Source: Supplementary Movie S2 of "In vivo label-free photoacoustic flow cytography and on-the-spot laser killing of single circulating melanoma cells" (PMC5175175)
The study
The authors build a photoacoustic (PA) system that scans blood vessels with 532 nm and 1064 nm imaging lasers. It is linked to a 1064 nm therapy laser that a detector can trigger when a 1064 nm imaging signal exceeds a preset threshold. It is aimed at circulating melanoma tumour cells (CTCs).

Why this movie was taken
To run detection and triggered irradiation in a living, anaesthetised Swiss Webster mouse. About one million cultured B16F10 melanoma cells are injected through a catheter; nothing is fluorescently labelled. Images fuse PA signals from the imaging and therapy lasers. The 532 nm signal comes mainly from haemoglobin in red cells and shows vessels; the 1064 nm signal favours melanosomes. A filled yellow circle, where drawn, is an added mark for a therapy laser shot (50 µm focal spot). Top left: before cell injection (control). Bottom left: after injection. Right: space for numbered, timed snapshots. The progress bar is labelled 7.1 s. Scale bar 100 µm; colour bar, normalised PA amplitude 0 to 1.

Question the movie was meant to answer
Do signals that trigger the therapy laser occur before or after cell injection, and if so, when and where?

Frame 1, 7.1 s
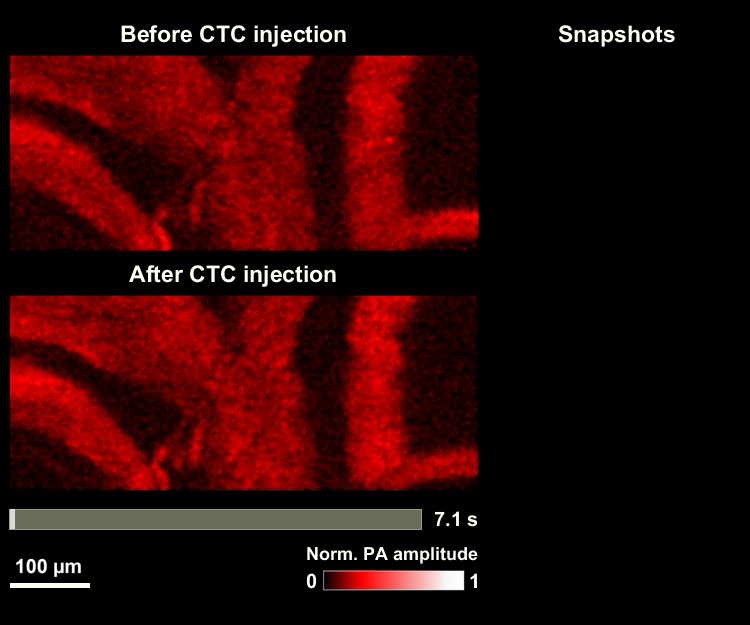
The system is a small network of blood vessels in a living mouse, seen through its own pigment. Haemoglobin packed in red cells absorbs the 532 nm pulses, warms and expands, and emits ultrasound, so the blood column maps each vessel while the haemoglobin-poor tissue between stays dark. A broad vessel roughly 120 µm across, a straight one of about 70 µm with a narrower side branch of about 30 µm, a curved vessel and a few fine, probably capillary-sized segments are all filled with blood. Wall structure and flow direction cannot be read here, so I would not call any of them artery or vein.

B16F10 cells should stand out because melanin still absorbs appreciably at 1064 nm, where haemoglobin absorbs weakly; in other work single pigmented melanoma cells were detectable at such wavelengths against 100–300 red cells [PMC3875961]. The experiment asks whether a melanin-laden cell carried past in the blood gives a 1064 nm signal strong enough to trigger the therapy laser, and whether blood alone ever does.

At this moment both recordings show only background blood. The same vessels appear before and after injection with similar, fairly even signal in the lower part of the amplitude scale, and the control therefore matches the test site. Neither shows a laser-shot mark, and no snapshot has been collected. Injected cells may be circulating elsewhere, but none is identifiable here yet. The bar has barely begun, so 7.1 s is probably the recording's total length.

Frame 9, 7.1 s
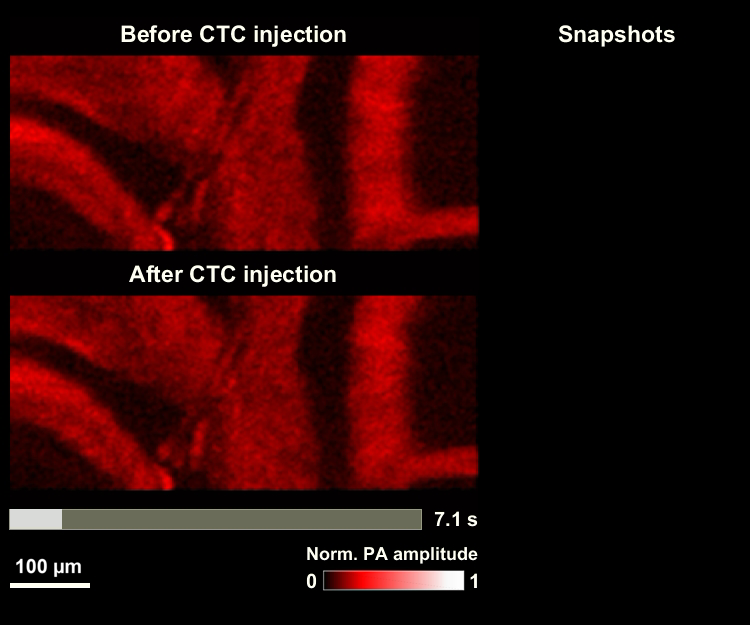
No tumour cell has been caught yet: for roughly the first 0.9 s, judged from the progress bar, both recordings show only red cells filling the same vessels. No compact strong source crosses the blood and no laser-shot mark or snapshot appears, so haemoglobin alone has not triggered the laser in the control. After injection, this brief quiet is expected if melanoma cells pass rarely; in other mouse studies many injected tumour cells lodge in lung capillaries on their first pass, which may thin their numbers here.

The broad vessel now reads better as a junction of two branches with a common trunk. Thin, haemoglobin-poor streaks extend from the wedge between the branches, in both recordings, so they are not an effect of the injected cells. They could be a cell-poor plasma layer between merging streams, or a tissue edge. The blood signal also looks less grainy, probably from frame averaging rather than altered blood content.

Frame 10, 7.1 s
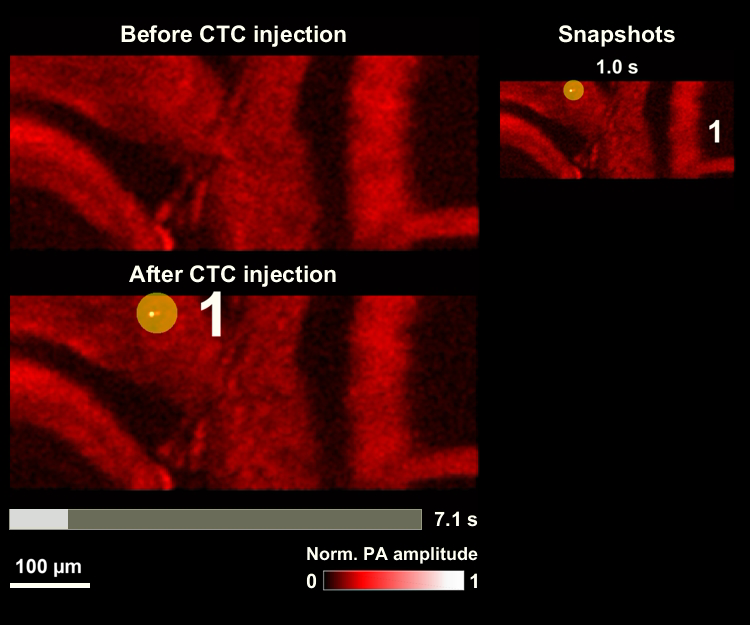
The first probable melanoma cell has now come through with the blood, and the system has fired on it. At 1.0 s, only in the post-injection recording, a compact source far stronger than the surrounding red cells appears inside one branch of the broad vessel, under the laser-shot mark. It was absent in the preceding frame, as expected of a cell carried in by flow rather than fixed pigment in the wall. Melanosomes pack much absorber into a tiny volume, so one cell can exceed the 1064 nm threshold while haemoglobin does not; the control still shows no shot.

The bright core is under about 10 µm with a fainter neighbour, perhaps uneven melanosome clusters or the same moving cell sampled by the imaging and therapy pulses. The therapy pulse may contribute to the brightness. A pigmented fragment is also possible, and whether the cell was killed cannot be seen. The surrounding vessels show no obvious change.

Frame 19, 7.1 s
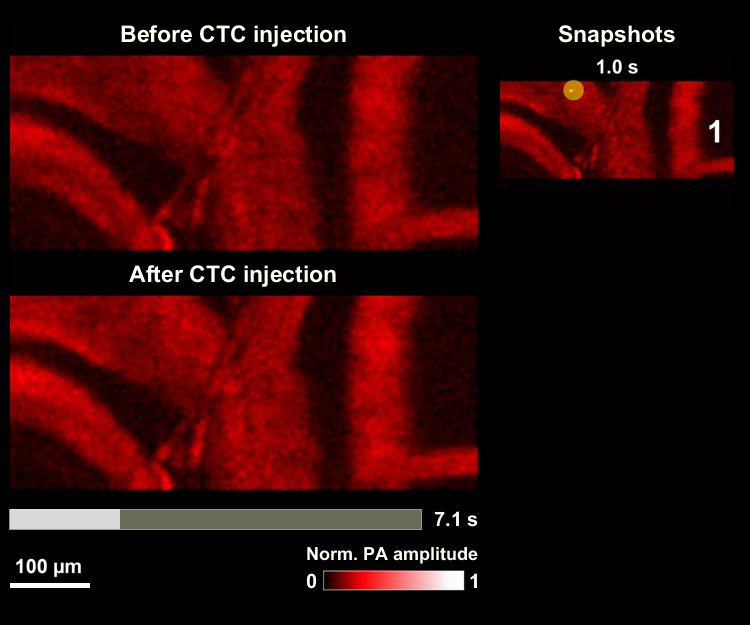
The probable melanoma cell has left the imaged blood, and only red cells remain visible. One scan after the shot, at 1.1 s, a weaker compact source remained about 7 µm from the bright core, where its faint neighbour had been; at 1.2 s it was gone. The recording behaves like a running average of two scans, so this remnant is most simply the carry-over of a source present in a single 0.1 s scan, not a lingering cell. Such brevity fits a cell or its debris moving on rather than pigment stuck to the wall.

In the companion recording without the therapy laser, melanoma cells in ear vessels advanced at only about 0.2–0.4 mm/s and each was picked up again in several scans as it crossed the field. Disappearance after one scan is therefore what destruction would look like, but those cells also dropped out of view between sightings, so an intact cell could be lost the same way and clearance does not show killing.

From then to about 1.9 s no further shot occurs in either recording. The branch stays filled with blood, with no obvious lasting gap or leakage at the target. The fine streaks at the wedge between branches flicker in both recordings while the vessels stay put laterally to well under 1 µm, so the shot did not cause this; shifting streams of cells and plasma, or small changes in focal depth, could.

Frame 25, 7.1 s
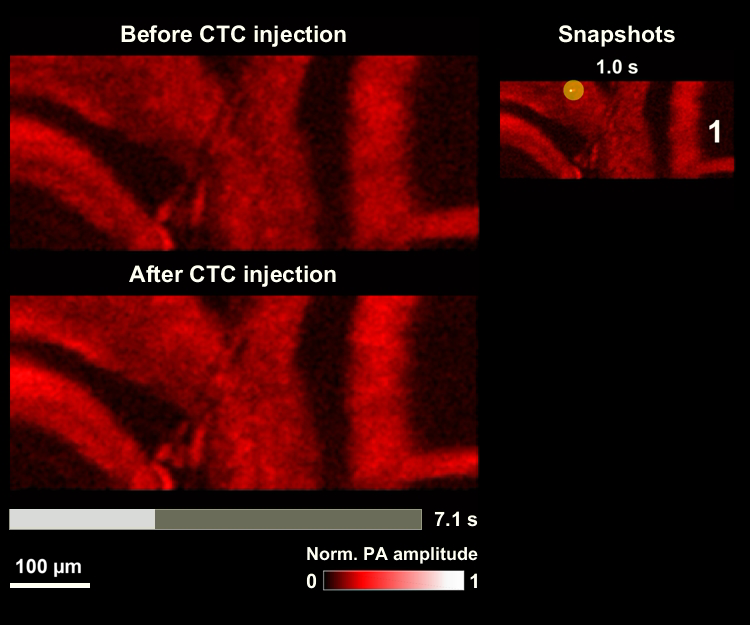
The blood goes on flowing without a detectable melanoma cell: from about 1.9 to 2.5 s on the progress bar, neither recording shows a compact strong source, a new shot mark or a second snapshot. The quiet since the first shot is now about 1.5 s, longer than the wait before it, which still fits tumour cells arriving singly and irregularly. One event is too few to give a rate.

After injection, the blood signal itself has risen. Starting just before 1.9 s and levelling off by about 2.2 s, all the vessels brighten together, by roughly 10–25% over their level at 1.2–1.7 s, while the control stays level. A simultaneous gain in vessels of different size, spread diffusely along each, points to better focus or illumination; a real change in haematocrit throughout the network within about 0.4 s is unlikely, and so are pigmented cells.

Slightly stronger patches come and go within the broad trunk. They stay low on the amplitude scale, so uneven red-cell packing or measurement noise explains them better than melanin does. The targeted branch remains filled with blood, so there is still no sign of lasting blockage or bleeding from the shot.

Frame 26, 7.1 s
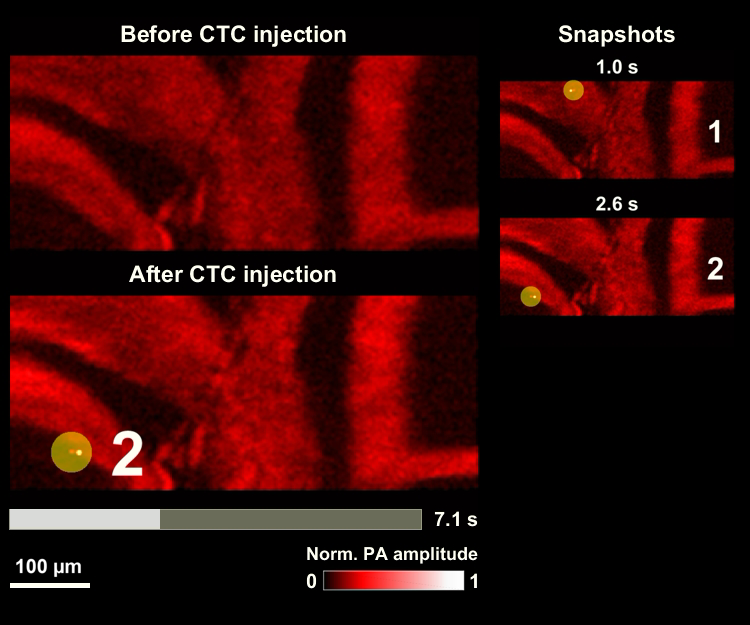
A second probable melanoma cell has arrived, and the laser has fired again. At 2.6 s, about 1.6 s after the first event and again only after injection, a compact strong source appears where the preceding frame had none. The control still has no shot, so blood alone has not set off the trigger.

This time the source lies at the margin of the curved vessel: the bright core sits on the edge of its visible blood column, and a fainter source at the mark's centre lies roughly 7–9 µm beyond it. B16F10 cells are wider than a red cell, so the cell was probably travelling along the vessel wall, in the rim where the blood column thins out and red cells are few. A separate unseen capillary running alongside is possible but not needed. An extravasated cell is less likely, given the sudden appearance. Swiss Webster mice are albino, which argues against native skin melanin.

The bright core is about 9 µm from the fainter source, along nearly the same axis as in event 1 but on the opposite side. In the companion recording of pumped melanoma cells the therapy signal is likewise offset to either side of the mark's centre, so the pair probably reflects a short lag between detecting and firing in a back-and-forth scan, and says nothing about the cell's direction of travel. Cell damage cannot be judged.

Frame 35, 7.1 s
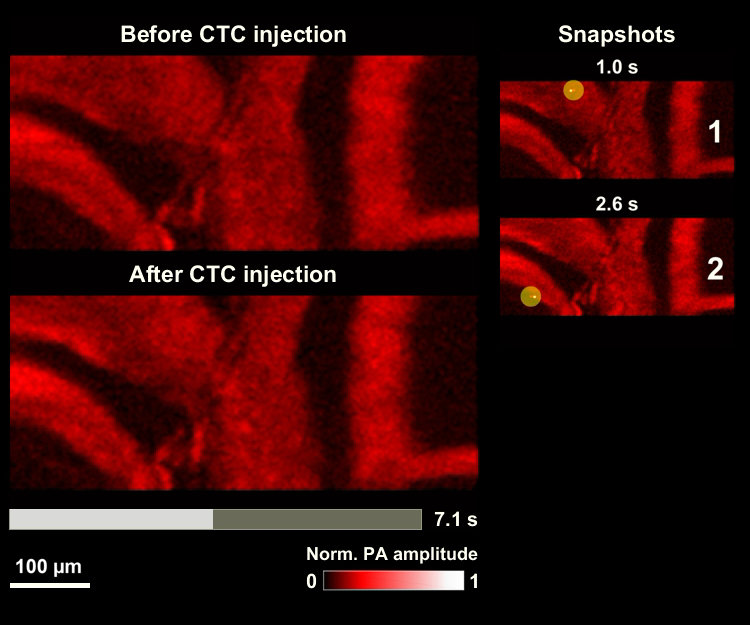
The second probable melanoma cell has now cleared, leaving only red cells in view. One scan after the shot, at 2.7 s, the bright core had vanished but a weaker compact source stayed at the mark's centre, where the fainter one had been; at 2.8 s it was gone. That brevity argues against resident pigment or a cell settled in the wall or tissue, and fits a cell or fragment moving on along the vessel margin.

The same sequence followed event 1, with the faint source holding its position each time for exactly one further frame. This is what two-scan averaging does to a cell recorded by the imaging lasers in a single scan, while the core is a one-frame signal from the therapy pulse. No pause of the cell is needed to explain it.

From then to about 3.5 s neither recording shows another shot. The curved vessel stays filled, with no spreading haemoglobin signal where the shot landed, so no bleeding is evident. Whether the cell survived is still unknown.

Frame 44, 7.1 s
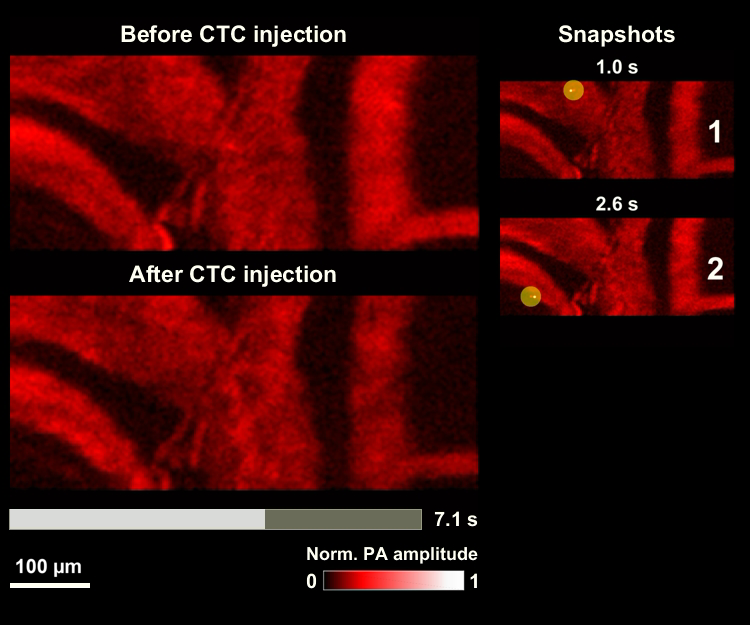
No third melanoma cell is detected from about 3.5 to 4.4 s: neither recording gains a shot mark or a compact strong source, and the control blood stays fairly even.

The blood signal after injection does change, though, and abruptly. Between 4.0 and 4.2 s, which two-scan averaging makes a single step, the straight vessel loses about a quarter of its signal and its side branch somewhat more, while the broad trunk keeps its mean level but turns mottled with darker pockets, still present at 4.4 s. These vessels keep their course to within about half a micrometre, so the blood has not drained away. So sudden a change, affecting some vessels more than others, probably reflects a small shift of the tissue relative to the focus; it has not reversed by 4.4 s, and a cut in the recording cannot be excluded. The mottling could also come from red cells packing unevenly around cell-poor plasma, for example if flow slowed, but flow cannot be read here. A laser effect is unlikely, because the last shot was about 1.5 s earlier and beside the distant curved vessel.

The straight vessel's earlier excess over the control had already faded by about 3.3 s and has now reversed, which favours focus or illumination over a lasting haematocrit difference.

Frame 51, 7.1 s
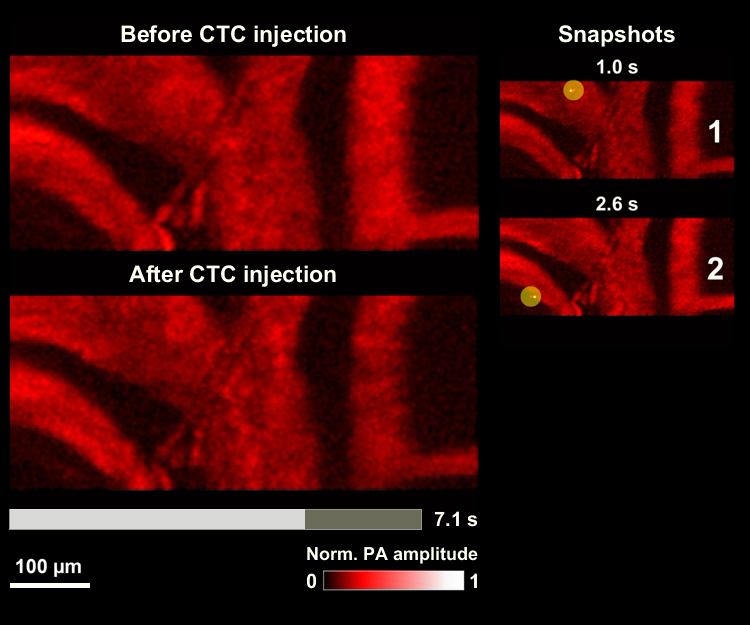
The blood carries no detectable third melanoma cell from about 4.4 to 5.1 s. Neither recording shows a compact strong source or new shot mark, so the quiet since event 2 is now about 2.5 s, the longest yet. Both earlier events are still absent from the control, where haemoglobin alone has not fired the laser.

After injection, the trunk stays mottled but its pattern changes. A dark pocket roughly 15–20 µm wide holds nearly the same place until about 4.6–4.7 s, then is lost among brighter streaks by about 4.9 s. In the companion recording of mouse ear vessels, melanoma cells drift at about 0.2–0.4 mm/s, and faster blood, 3–7 mm/s, is reported elsewhere for ear vessels [PMC3875961]. Even at the slower speed a plasma gap would move 40 µm or more in 0.2 s, so focus explains the pocket better than red-cell packing, unless flow here is slower still. The control trunk also becomes briefly streaky, so such texture does not require tumour cells. The straight vessel remains weaker than in the control but filled, with no sign of bleeding or lasting blockage.

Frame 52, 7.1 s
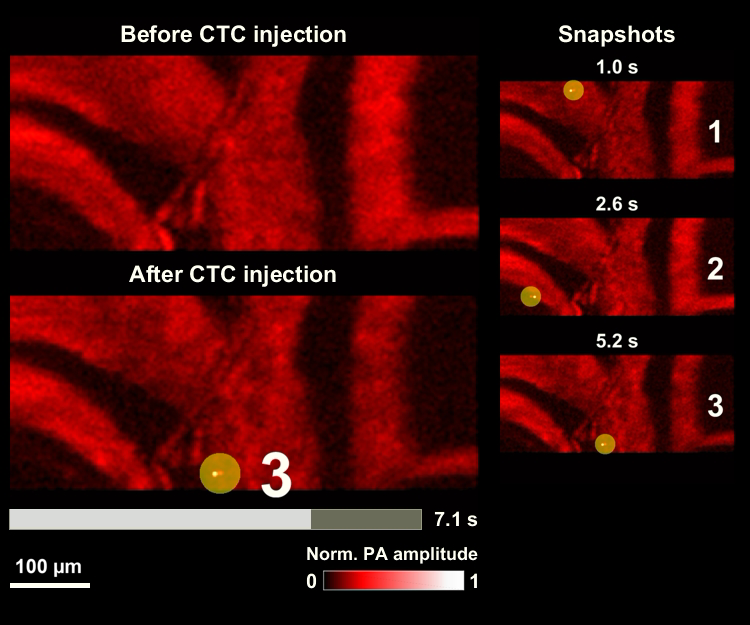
A third probable melanoma cell has come through with the blood, ending the 2.6 s quiet, and the laser has fired again. At 5.2 s a compact strong source appears near the edge of the broad trunk, where the preceding frame showed only red-cell signal. The control still has no shot. Three sudden arrivals in different places, at intervals of 1.6 and 2.6 s, fit single pigmented cells carried by flow better than fixed pigment, though a melanin-bearing fragment remains possible.

The bright core again sits about 7 µm from a fainter source, on the same side as in event 1. This pair lies across the trunk, not along its probable flow axis, and all three pairs share nearly one orientation whatever the vessel's course. That supports a lag between detection and therapy pulse in the scan rather than travel of the cell. The trunk remains filled, but cell damage cannot be judged.

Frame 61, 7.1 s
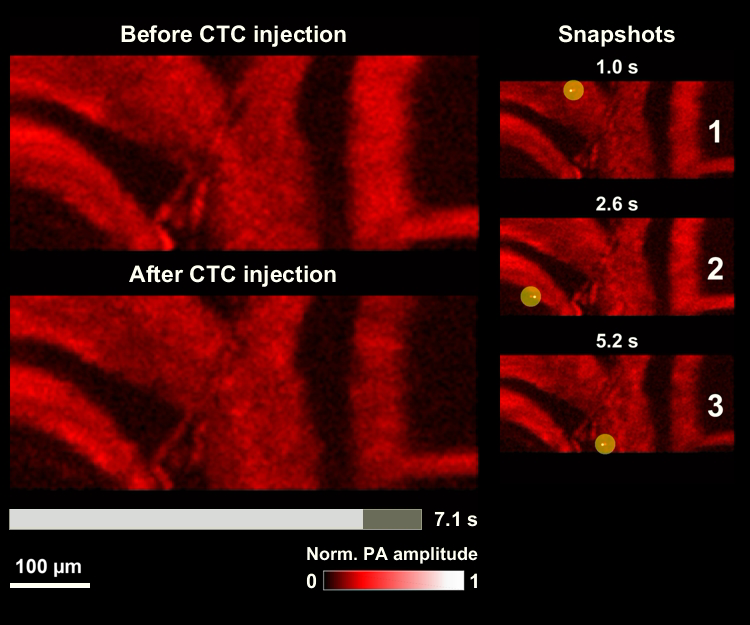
The third probable melanoma cell has gone, and the trunk again carries only red cells. At 5.3 s, one scan after the shot, the bright core was absent but a weaker compact source remained at the mark's centre, where the fainter member of the pair had been; at 5.4 s it too had vanished. All three events have now ended this way, with exactly one frame of remnant, in the broad vessels and at the curved vessel's margin alike. That uniformity confirms two-scan averaging as the cause: each cell was recorded in a single scan, with no sign of slowing at the target.

From then to about 6.1 s neither recording shows another shot, and the control has had none. The trunk's mottling eases while the wedge streaks sharpen and then blur, probably through small movements in focus. Blood still fills the targeted edge without evident leakage, but clearance does not show that the cell was destroyed.

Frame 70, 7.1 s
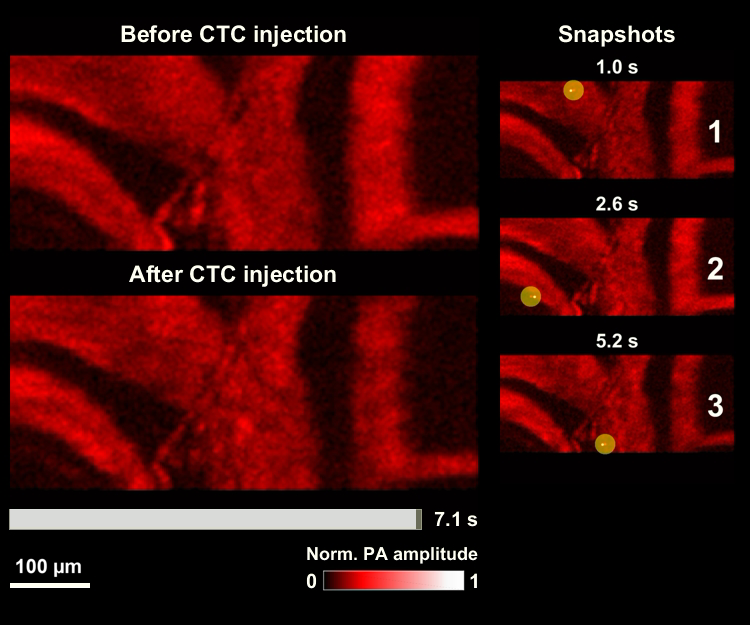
The blood carries no fourth detectable melanoma cell from about 6.1 to 7.0 s, and the control reaches nearly the end of its recording without a shot. The tally is three triggered events after injection (1.0, 2.6 and 5.2 s) and none before, as expected if rare melanin-rich cells, not haemoglobin, cross the threshold. Three is still a small count, and cell identity and killing remain inferred.

The post-injection trunk turns mottled again by about 6.4 s. One slightly stronger patch, about 20 µm wide and roughly 65 µm from the third shot, recurs in nearly the same place until the end. It stays low on the amplitude scale and does not trigger the laser, so a fine vessel crossing the trunk, or texture brought into focus by small movements, explains it better than a tumour cell in flow. An adherent, weakly pigmented cell is less likely but possible. The vessels remain filled, without evident bleeding or blockage.

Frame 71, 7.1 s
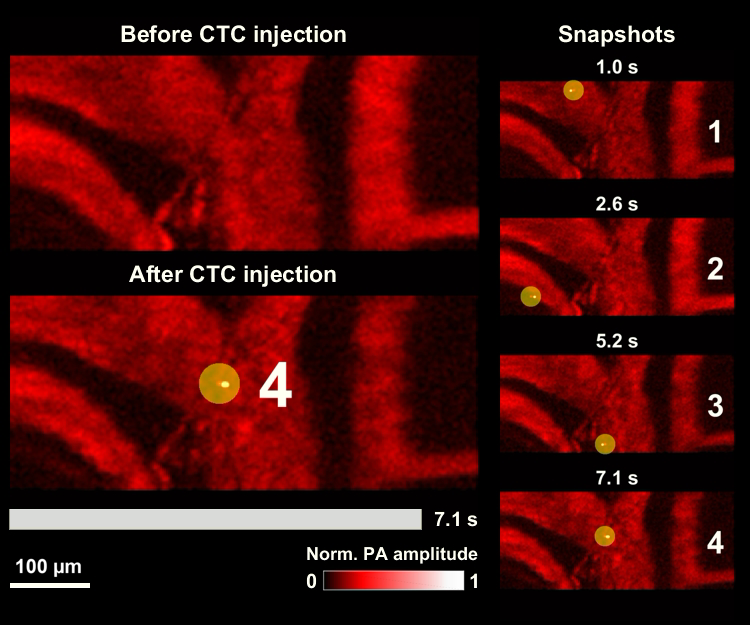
A fourth probable melanoma cell has arrived with the blood, and the laser has fired once more just as the recording ends. At 7.1 s a compact strong source appears where the left branch joins the broad trunk, in a spot that held only red-cell signal in the preceding frame. It lies roughly 60 µm from the recurring weak patch, so that patch did not cause this trigger.

The bright core is again about 7 µm from a fainter source at the mark's centre, now on the same side as in event 2. Sides alternate over the four events along nearly one axis, whatever the vessel's course, which strengthens the scan-timing explanation, probably with scanning in both directions.

The answer is four triggers after injection (1.0, 2.6, 5.2 and 7.1 s) and none before. Taken alone, and with equal trigger rates, all four would fall after injection by chance about once in 16. The authors' caption adds that the whole control lasted 20 minutes, with no 1064 nm signal of the size expected from such a cell, so what is shown is an excerpt of a much longer silence and the link to injection is considerably stronger. The picture then holds still, so this cell's clearance was not recorded, and killing remains unshown.

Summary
Red cells fill a small vascular network in a living mouse ear, and their haemoglobin absorbs the 532 nm pulses, so the blood maps each vessel. Melanin still absorbs well at 1064 nm, where haemoglobin absorbs weakly, so a melanosome-rich cell can cross the trigger threshold that blood does not; other work detected single pigmented melanoma cells against 100–300 red cells at such wavelengths [PMC3875961].

Both recordings begin with blood alone. After injection, compact strong sources appear abruptly and the therapy laser fires at 1.0, 2.6, 5.2 and 7.1 s, while the control gains no shot. Each source is probably a melanoma cell carried in by flow, though a pigmented fragment would look alike. Each of the first three leaves a faint trace for exactly one more frame and is gone 0.2 s after the shot, as two-scan averaging of a cell recorded in a single scan would give; the fourth coincides with the end of the recording. The targeted vessels stay filled, without visible bleeding or blockage. The post-injection vessels brighten together by about 2.2 s; between 4.0 and 4.2 s the straight vessel abruptly loses about a quarter of its signal and stays weak while the trunk turns mottled. Changes in focus explain both best. Whether any cell was killed cannot be seen.

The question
Triggering signals occur only after injection. Event 1 (1.0 s) lies in the left branch of the broad vessel, event 2 (2.6 s) at the margin of the curved vessel, event 3 (5.2 s) near the edge of the broad trunk, and event 4 (7.1 s) where the left branch joins the trunk. The numbered snapshots and shot marks show them; the control carries no mark throughout.

The movie answers when and where clearly for these two recordings. Four against none in one site over 7.1 s would by itself be only suggestive that injection caused the triggers. The authors' caption reports that the full control ran 20 minutes without a 1064 nm signal of tumour-cell size, which makes the link strong. Cell identity is still inferred from pigment-like signal.

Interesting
Each cell was seen in one scan only. In the companion recording without therapy shots, melanoma cells in ear vessels moved at about 0.2–0.4 mm/s and were picked up repeatedly as they crossed the field. Vanishing at once after the shot therefore fits destruction, which is how the authors read it, but the untreated cells also dropped out of view between sightings. Confidence is low to moderate. The same vessels imaged with the therapy laser disabled, and labelled cells followed downstream, would test it.

Event 2 lies at the rim of the curved vessel's blood column, and event 3 only about 8 µm inside the trunk's edge. Melanoma cells might travel near the wall, where red cells are few, but two of four events prove nothing, and a neighbouring unseen capillary is possible for event 2. Confidence is low. A plasma dye with fluorescently labelled B16F10 cells would show how each cell lies in the lumen.

The trunk becomes mottled after injection, and a weak patch about 20 µm wide stays in one place through the last second. Altered red-cell packing, slowed flow or an adherent, weakly pigmented cell could contribute, but a shift in focus is likelier. Confidence in a biological cause is low. Breathing-gated depth stacks, flow measurement, separate 1064 nm images and a sham injection would separate these.

